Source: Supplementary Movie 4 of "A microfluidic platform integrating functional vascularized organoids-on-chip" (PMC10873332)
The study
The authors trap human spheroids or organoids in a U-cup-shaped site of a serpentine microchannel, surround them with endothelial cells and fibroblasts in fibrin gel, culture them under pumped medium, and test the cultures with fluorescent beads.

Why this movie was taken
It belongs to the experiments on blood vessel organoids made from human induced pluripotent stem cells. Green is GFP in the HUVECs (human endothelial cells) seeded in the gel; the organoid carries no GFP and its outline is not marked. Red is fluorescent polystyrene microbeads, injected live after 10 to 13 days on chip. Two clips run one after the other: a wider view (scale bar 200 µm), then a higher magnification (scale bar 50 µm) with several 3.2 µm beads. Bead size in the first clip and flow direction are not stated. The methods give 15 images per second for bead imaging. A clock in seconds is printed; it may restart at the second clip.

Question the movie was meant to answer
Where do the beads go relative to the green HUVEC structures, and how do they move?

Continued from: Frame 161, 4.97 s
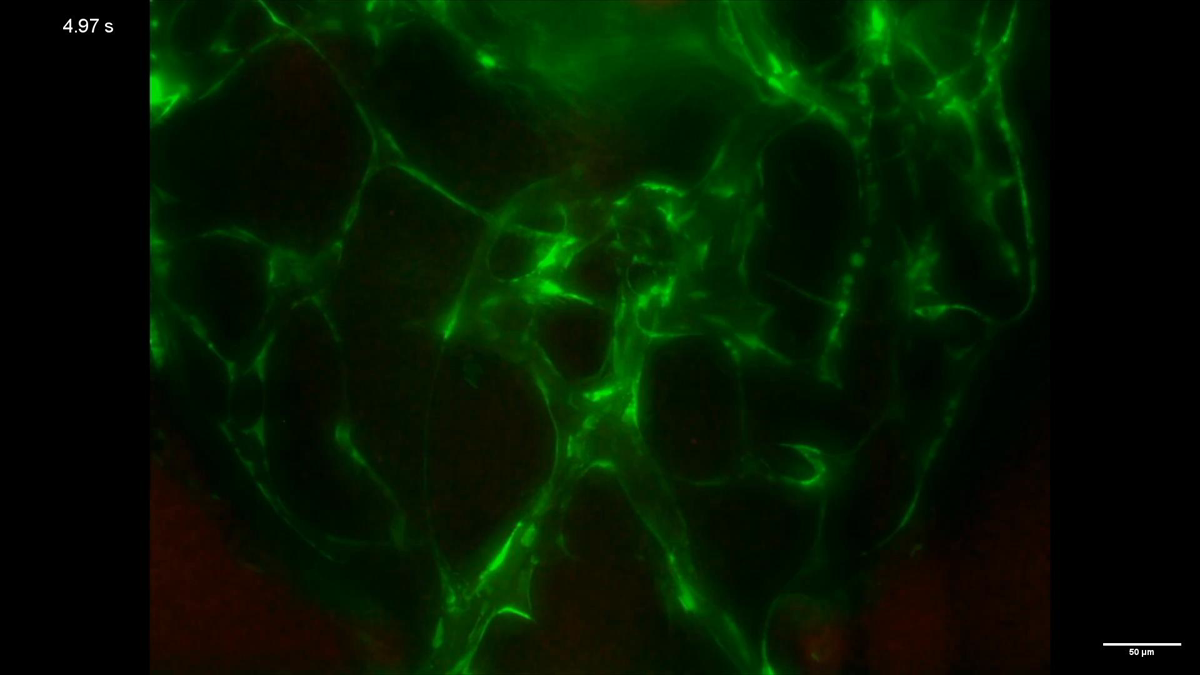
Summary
HUVECs have built a branched network through the gel around the blood vessel organoid, and fluid moves beads through part of it. In the first clip, a bead creeps at about 20 µm/s beside a HUVEC strand (0.00 s), then speeds up along it. It turns at a junction into a faintly labelled segment (2.94 s). It then moves in fits and starts beside the central mesh and through the stem into a base strand (4.34 s), and reaches the lower channel region at 1.1 to 1.2 mm/s, where it slows (5.74 s).

The second clip shows the outlet, where a wide side vessel bends into a stem with two legs. Six beads pass. All go down through the stem; three leave by the leg nearer the side vessel (0.21, 0.91 and 3.43 s) and three by the opposite leg (1.33, 1.61 and 3.15 s), which the first clip's bead also used. Speeds run from about 0.2 to 2 mm/s, with the two scale bars disagreeing by about 1.5 times. No bead is seen from 1.68 to 2.80 s or from 3.50 to 4.97 s, and no tracked bead gets stuck.

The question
Largely answered for the HUVEC network. Beads follow HUVEC structures: they move along strands, turn at a junction (2.94 s, first clip), enter the stem from the side vessel, and part at its fork into either leg. One bead in the second clip covers strand, node, side vessel, stem and leg from 3.08 to 3.43 s. Motion is directed, much faster than diffusion and uneven in speed, so lumens carrying flow are the best explanation.

Flow through the organoid's own vessels is not shown, because they are unlabelled. Single-plane images cannot prove that beads are inside lumens, and a few beads cannot exclude leakage. The GFP may be a still picture, so it cannot show whether walls move. Both vessel layout and pump pulsing probably shape speed: two beads in view at once move several-fold differently (1.26 to 1.33 and 3.08 to 3.15 s), while the first clip's bursts within one strand suggest pulses. The authors state strong syringe-pump pulses for their other blood vessel organoid movie, but not for this one.

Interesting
1. The first bead's path starts over hazy GFP (0.00 s) and later crosses a faintly labelled segment (2.94 s). In the second clip that later segment looks like a wide, dim HUVEC vessel with brighter edges, and other beads use it. The hazy start could still be organoid vessel joined to HUVEC vessel, or HUVEC endothelium out of focus. Low confidence. A differently labelled organoid line, imaged in 3D with beads, would tell.

2. Successive beads through one stem divide equally between its legs, and speed varies about fiftyfold along the first bead's route. Both legs are therefore open, while endothelial cells upstream may experience very different shear. In the mouse retina and zebrafish, such differences direct endothelial migration, stabilising high-flow segments while low-flow ones regress (PMC4401640). The split and the variation are clear, but what sets them is uncertain, and seven beads cannot give flow fractions. Many tracked beads under steady pressure, with measured lumen diameters, would test this.

3. In the second clip, one strand to the side of the mesh looks like a row of rounded GFP bodies, while the stem is continuous. No bead was seen there. It could be regressing, unperfused endothelium, or cells that have not yet joined. Low confidence. Imaging over days, with a death marker and basement-membrane staining, would distinguish these.

